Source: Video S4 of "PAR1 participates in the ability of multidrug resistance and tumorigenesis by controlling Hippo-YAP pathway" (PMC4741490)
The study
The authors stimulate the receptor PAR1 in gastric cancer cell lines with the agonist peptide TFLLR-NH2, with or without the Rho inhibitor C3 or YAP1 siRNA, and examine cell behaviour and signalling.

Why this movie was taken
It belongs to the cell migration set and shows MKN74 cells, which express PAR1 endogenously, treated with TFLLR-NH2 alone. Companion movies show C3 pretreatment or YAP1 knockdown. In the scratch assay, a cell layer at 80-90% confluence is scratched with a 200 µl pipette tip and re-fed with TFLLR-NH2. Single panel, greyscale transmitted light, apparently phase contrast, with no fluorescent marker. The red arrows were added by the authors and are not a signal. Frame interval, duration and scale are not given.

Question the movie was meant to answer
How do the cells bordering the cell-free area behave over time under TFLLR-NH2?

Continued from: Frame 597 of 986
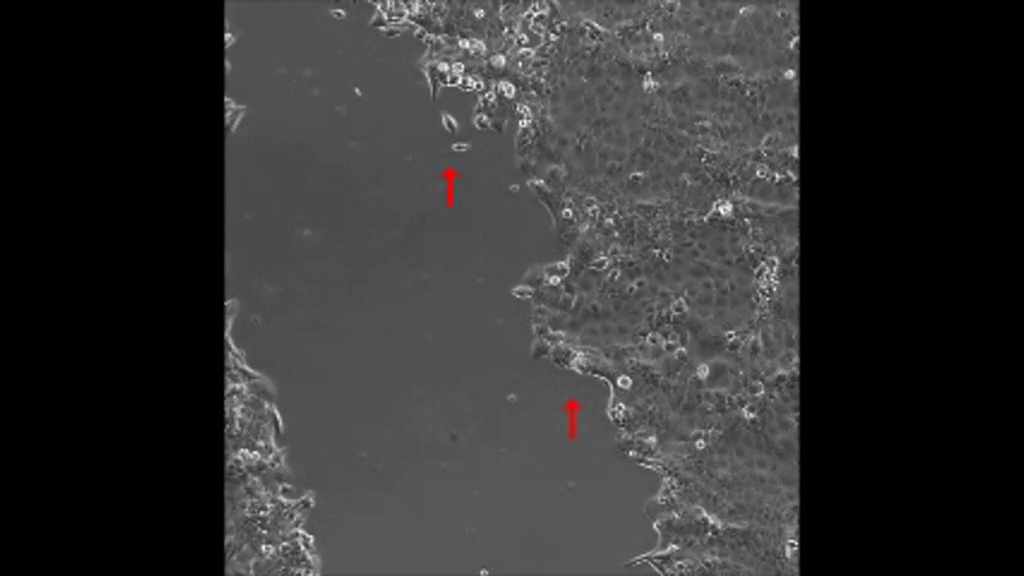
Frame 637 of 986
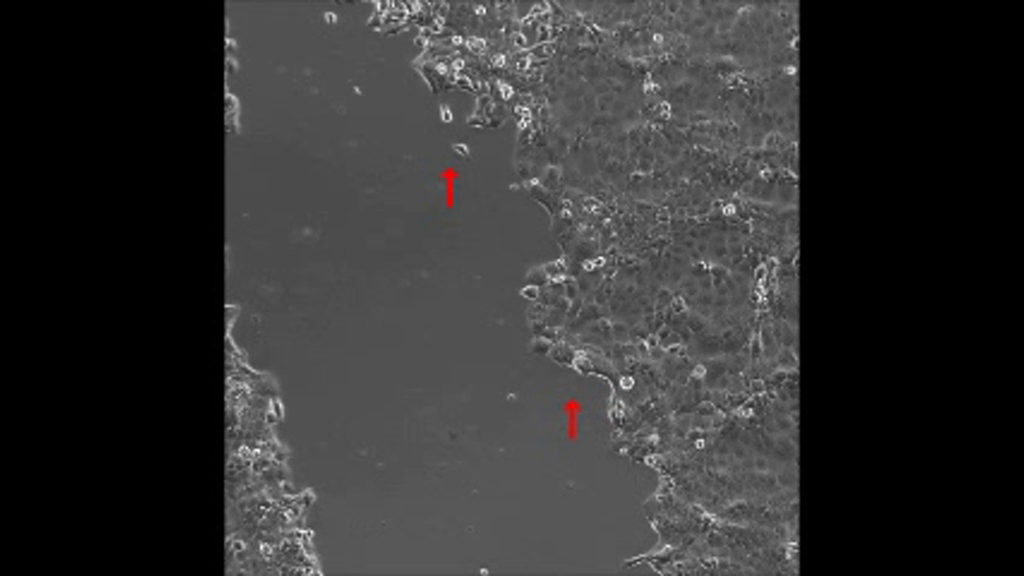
The border cells keep switching between gripping and rounding, and the main margin gains almost no ground while the opposite one still creeps in. At the middle foothold, the lens-shaped tip cell shortens into a teardrop and draws back toward the sheet, while rounded cells behind it flatten. Just behind them, an angular cell gives way to two bright bodies side by side, which persist. Division is plausible, but no clear mitotic rounding is resolved, so a constricting or blebbing cell remains possible.

The bulge at the upper arrow partly re-spreads: its outer cells form a pointed front with taut, concave edges, and one rounded clump broadens into an angular patch. The loosening there was therefore not a one-way loss of adhesion. The two detached cells beside it shorten and become wedge-like without leaving. On the opposite margin, slender border cells become thicker and rounder even as that edge moves forward.

In the interior, paired round cells flatten into crescents, the bright lobed body shrinks, and a ridge lengthens into strands. Cycling RhoA contractility and Rac-driven spreading could underlie this turnover, but the movie cannot attribute it to PAR1.

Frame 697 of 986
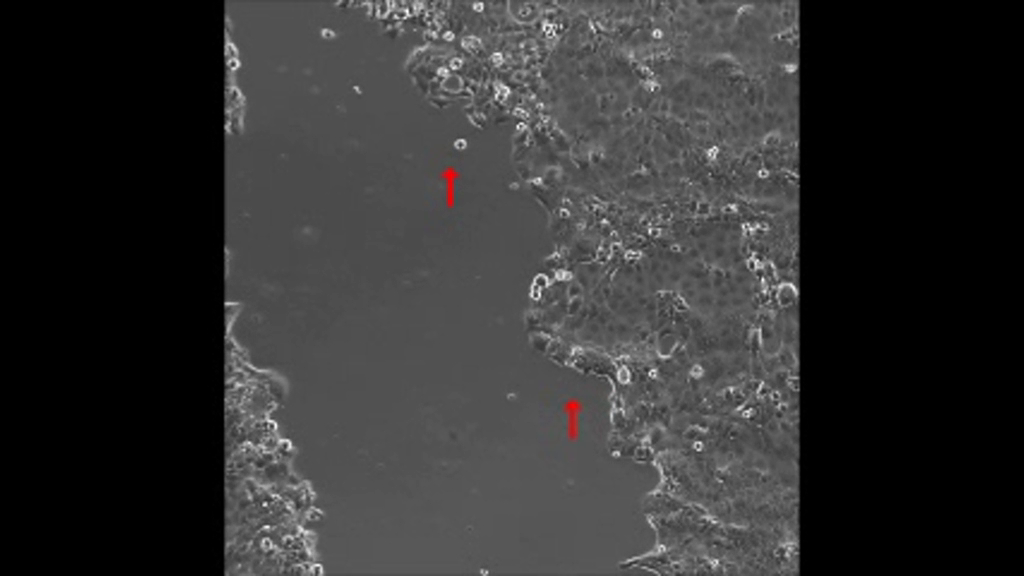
The bulge at the upper arrow regains cohesion. Its border cells spread from a taut, pointed front into a broad lobe and fill the notch beneath it, while the nearer detached cell rounds up, shifts back and merges with them. Separation was therefore reversible for that cell, probably through renewed adhesion; its partner rounds up and remains outside.

At the middle foothold, the teardrop-shaped tip cell rounds up, stays compact for a while, then gives way to two adjoining bright bodies. This sequence fits division better than earlier candidates, but the bodies are unequal, so blebbing or a joining neighbour remains possible. Near the lower arrow, the long-rounded cell becomes oval.

Two kinds of ring appear. Within the bulge, a triangular opening forms between spreading cells and rounds off; its inside is as featureless as the wound, so it is probably a hole pulled open or enclosed between loosely joined cells. Deeper in the sheet, smooth, bright-rimmed swellings larger than most nearby cells rise. They may be fluid-filled domes, which confluent epithelia form by pumping fluid beneath themselves [PMC10690596], or swollen, dying cells. The main margin hardly gains ground here; what closure there is comes mostly from the opposite side, where border cells broaden and push forward.

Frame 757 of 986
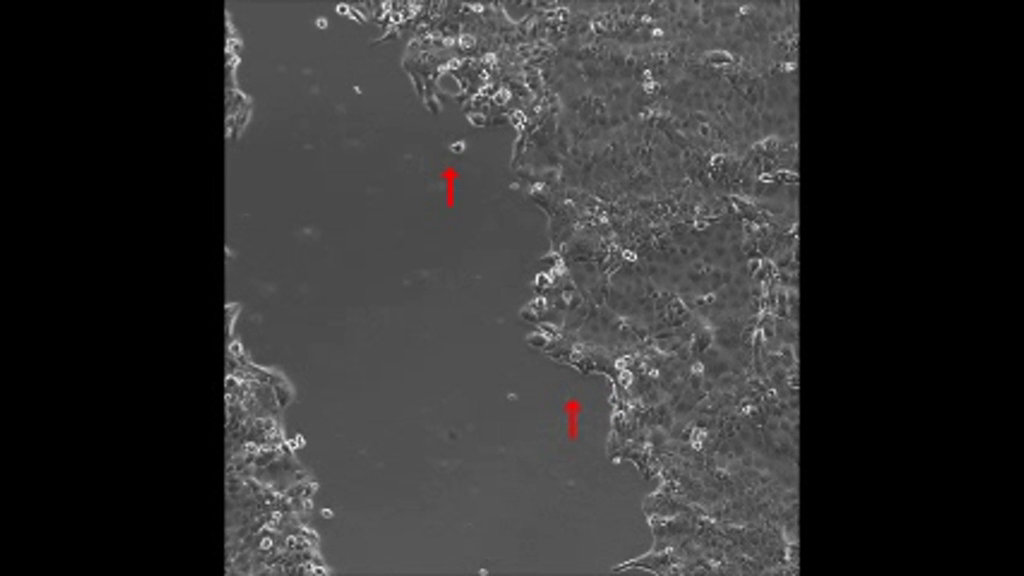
The border cells gain more ground here than in the preceding stretches, on both sides of the wound, while the sheet's swellings prove short-lived, which favours fluid-filled blisters over dying cells. The largest, deep behind the middle foothold, stays round and then abruptly breaks into a grainy cluster, while the one behind the lower arrow shrinks more gradually and disappears. Fine lines then run through the layer between the foothold and the place where it lay, probably because the sheet is settling back onto its substrate and cells are pulling across it. The hole in the upper bulge persists and widens.

At the middle foothold, the two adjoining bodies move apart and later turn angular, while neighbours draw into points facing the gap. Separation and respreading are compatible with division, but their unequal sizes leave it unproven. Behind the lower arrow, the long-rounded cell gains a smaller rounded partner but does not respread, so extrusion or death competes with division there.

The broad lobe at the upper arrow frays again into spindle cells at its outer edge, and rounded cells loosen from its far end; the detached cell regains an angular shape without migrating. On the opposite margin, one rounded cell separates. Adhesion thus remains locally unstable even as closure proceeds; PAR1's contribution cannot be isolated.

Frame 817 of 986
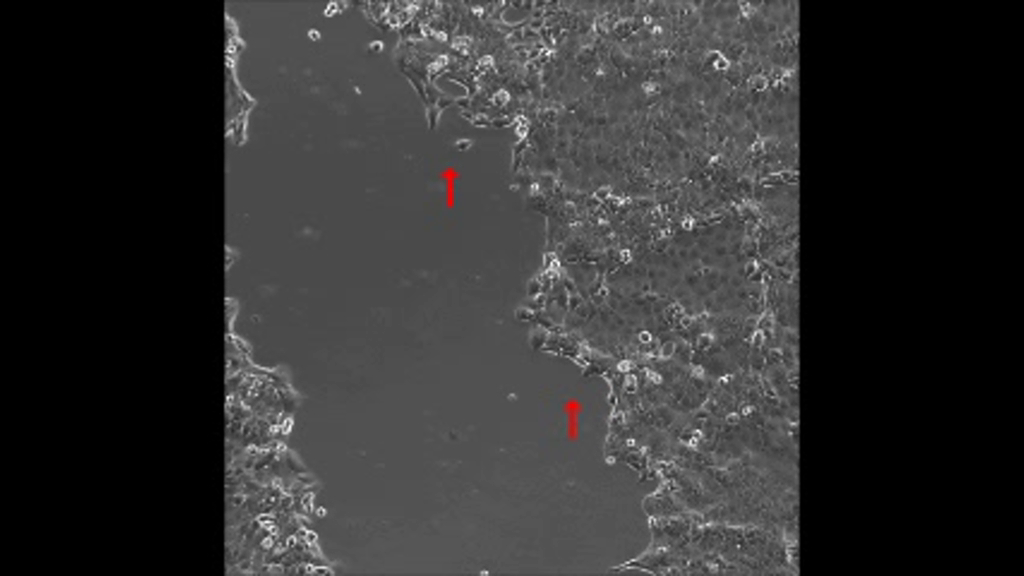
The border cells keep pulling the sheet into points and taut edges, while closure slows again. At the upper bulge, the outermost cells draw out into a sharp tip and the nearby hole stretches into a larger, smooth oval, as expected if tension from the tip pulls loosely joined cells apart. Above the middle foothold, a concave notch becomes a straight, thin edge, and the rounded cells beside it flatten, consistent with renewed spreading.

The detached cell becomes a spindle, rounds up and lengthens again almost in place. Another rounded cell pulls free beyond the bulge, while a protruding pair on the opposite margin flattens back against it.

In the interior, the fine lines fade, suggesting that tension eases. An oval swelling rounds up, then collapses into lobes. Behind the lower arrow, a ring rises again where the earlier one had subsided. Refilling at one site would suit a fluid blister beneath a still-sealed layer better than a dying cell, though neither is proven. RhoA's role stays unseen.

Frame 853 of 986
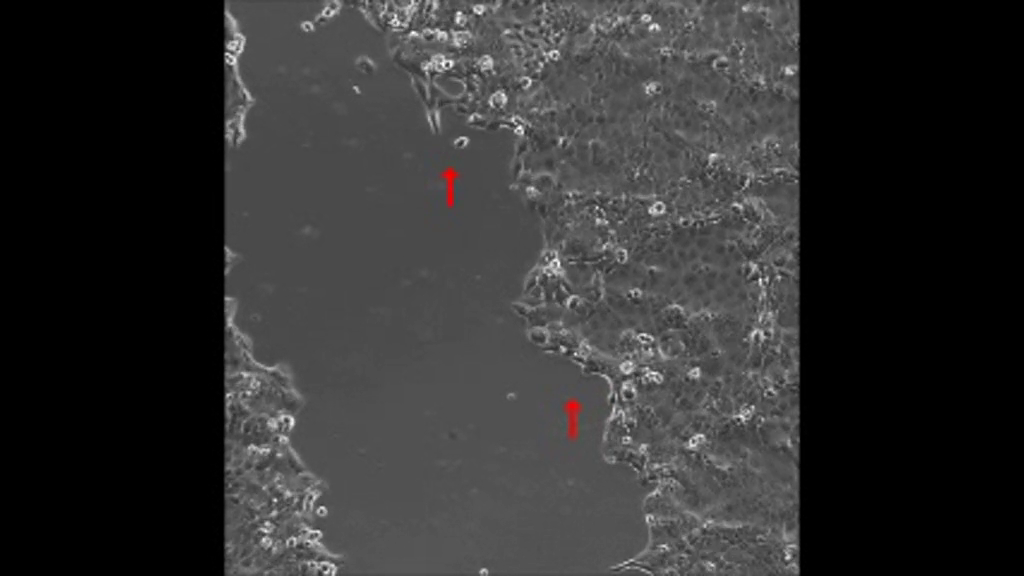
The border cells keep reshaping the edge while the wound narrows slowly. At the upper arrow, the tip of the bulge thins into a slender process, its two bright sides running parallel and meeting at the end. These are probably the phase-bright edges of one drawn-out cell, or a tight pair, still gripping as the bulge pulls from behind. The oval hole behind it keeps its size and smooth rim, unlike the swellings that collapse elsewhere. The detached cell shortens to an oval, whereas the free cell beyond the bulge moves about a cell's length away and flattens, so it is probably reattaching.

Behind the lower arrow, a compact round cell quickly becomes two equal, adjoining bodies that stay paired and look flatter by the end. This is the best candidate yet for division, matching mitotic rounding followed by cytokinesis, though full respreading is not seen. One such event cannot show YAP-driven proliferation. Beside it, a small oval ring becomes broader and fainter, perhaps a blister spreading or subsiding.

The middle foothold trades a rounded tip for a short spike, and the opposite margin gains slightly at its lower end.

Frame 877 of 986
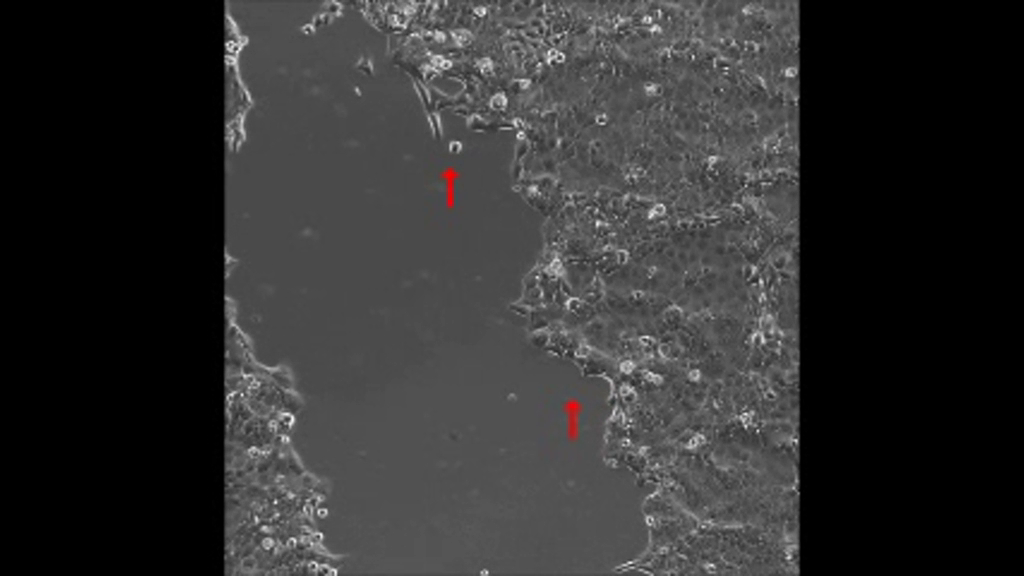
The border cells re-grip largely in place, and this stretch adds only a single new image, so it shows small steps rather than a trend. At the middle foothold, the bright heap of rounded cells becomes flatter and duller while its spike lengthens slightly. Lamellipodial spreading after contraction would explain both, though Rac and RhoA activity remain unseen. The edge between the upper bulge and the foothold holds nearly the same line. Below the lower arrow, the smooth edge breaks into a rougher border, suggesting that tension along it eases or that cells there protrude unevenly.

The free cell beyond the bulge becomes angular, strengthening the case for reattachment. The detached cell at the upper arrow rounds up and shifts slightly away from the sheet, so it is still poorly spread. The slender process at the tip of the bulge persists beside the hole.

In the interior, a new compact round cell appears, possibly entering mitosis or detaching, and the broad ring behind the lower arrow shrinks, consistent with a subsiding blister.

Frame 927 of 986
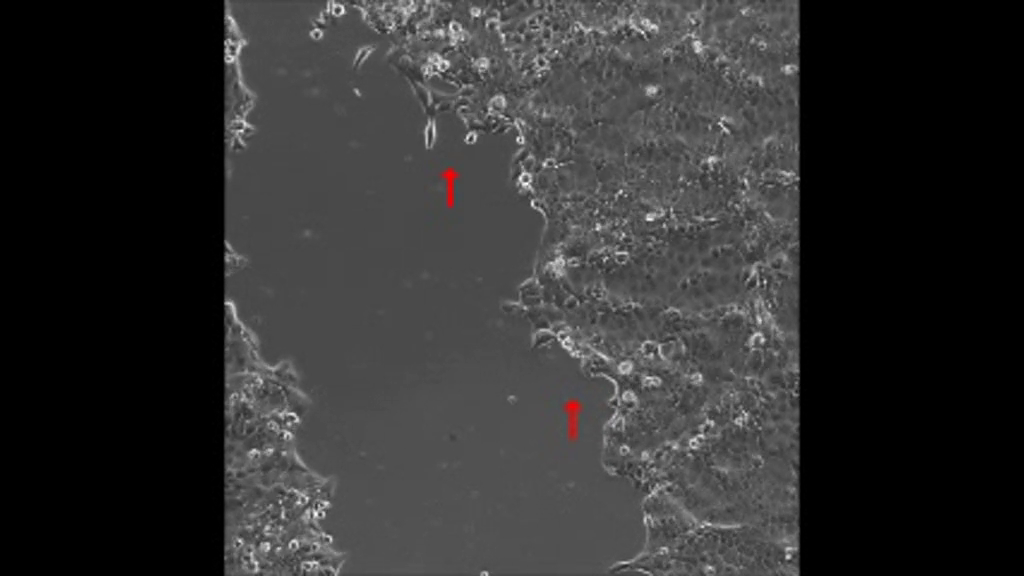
The border cells pull the sheet into smoother edges between gripping points, and the wound narrows slowly from both sides. Between the upper bulge and the middle foothold, the rough front becomes a thin, concave edge below newly rounded border cells. The arc at the lower arrow also smooths and draws back a little. Both suggest tension along the edge, perhaps from RhoA-driven actomyosin, though spreading cells could produce similar curves.

At the upper arrow, the slender process shortens into a compact, bright-edged spindle joined to the bulge by a narrowing strand, so the cell at its tip grips while its link behind thins. The hole behind it becomes narrower. The detached cell turns oval, then shifts back to the bulge and rounds up beside it, without clear merging. The free cell beyond the bulge stretches into a spindle, further supporting reattachment.

Border cells at the foothold fan out and lengthen their spike, while the opposite margin gains small tips. In the interior, the compact round cell soon disappears without visible daughters, leaving mitosis unsupported, and a grainy cluster appears and largely disperses, probably by flattening or fragmenting.

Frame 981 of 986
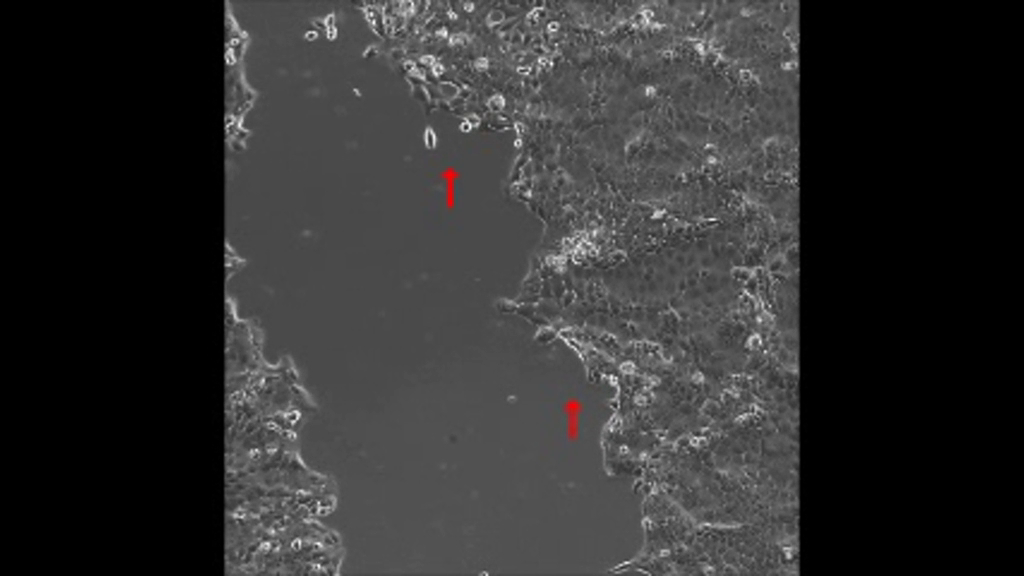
The sheet ends the movie with its wound still open: its main margin gains almost no ground, while the opposite margin still creeps in. At the upper arrow, the strand linking the spindle-shaped tip cell to the bulge thins and gives way. The cell stays put with bright edges while the bulge recoils, so contraction probably outpulled the junction. The cell that had long lain detached here does the reverse, settling against the lower border of the bulge. The spindle beyond the bulge also returns to its margin and shortens, while a small cluster separates farther out. Cells are thus still exchanging places between sheet and gap.

At the foothold, the spike lengthens slightly, and beaded cells below it merge into a taut edge. Behind it, a smooth, dark patch that was already present sharpens and gains a bright rim, then abruptly gives way to a grainy heap, as expected if a blister bursts, though dying cells remain possible. The ring behind the lower arrow subsides.

The border cells cycle between spreading and contraction. PAR1-RhoA could contribute, but testing that needs the untreated, C3 and YAP1-knockdown comparisons.

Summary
MKN74 border cells close the wound as a mostly joined sheet, with the rows behind the front moving much more than the deep interior. The movie shows 66 images, each held for about 15 frames, so frames 1 and 11 are the same moment. Both margins advance from the first new image, steadily and fastest at the start. About half of the total gain is made by frame 301, after which closure falls to roughly 40% of the early rate, with a brief recovery around frames 697-757. By the end about a third of the visible gap is covered. In the second half the short visible stretch of opposite margin covers about as much new ground as the whole main margin.

From about frame 301, border cells spread, contract, round up and re-grip repeatedly. The smooth, scraped rim becomes points and taut arcs. The middle foothold retracts by frame 481, rebuilds by 523 and contracts again by 567. The upper bulge loosens, regains cohesion near 697, opens a lasting hole and frays again by 757.

Alternating Rac-driven spreading and RhoA-driven contraction could produce this, with PAR1 feeding RhoA, but no activity is visible. The frame interval is unknown, so real speeds cannot be given.

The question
Partly answered. Under TFLLR-NH2, border cells advance into the gap from both sides, mainly as a cohesive sheet, unevenly and without full closure (frames 1, 301, 981). They often lose ground locally before regaining it (481, 523, 567). A few detach near the upper arrow, none migrates far alone, and some return to the sheet (697, 981).

The companion movies point the way the authors' design predicts. Over a similar number of images, the open area falls by about 20 percentage points of the field here, about 11-13 with YAP1 knockdown and about 8 with C3. That would suit a need for Rho and YAP in closure. It is only one field per condition, with different starting edges, an unstated interval and companions matched by file order. There is no untreated movie, so PAR1 itself remains untested.

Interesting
1. Smooth swellings form, collapse and in one place refill inside the sheet (697, 757, 817). They may be domes of pumped fluid, implying tight junctions and polarity; dying cells are an alternative. The ring in the upper bulge is different, probably a hole between cells. Moderately unsure. Confocal height imaging, ouabain and a death dye would separate these.

2. Cells at the upper bulge detach, switch between round and spindle shapes, and sometimes return (301-981). This suggests reversible adhesion rather than committed single-cell escape. Shape switching and one return are clear; cell identity over the whole movie is less certain. Sparse nuclear labelling with E-cadherin and paxillin reporters, with and without C3, would test it.

3. Footholds and arcs recur along the margin (371, 523, 981), possibly because actomyosin tension links gripping cells; in other epithelial wounds RhoA activity is highest at a border carrying such a cable [PMC12341579]. However, smooth concave edges also appear in the C3 and YAP1-knockdown movies, so arcs alone do not report Rho activity. Laser-cutting an arc while imaging myosin and RhoA, with agonist and vehicle controls, would test whether PAR1 strengthens the tension.

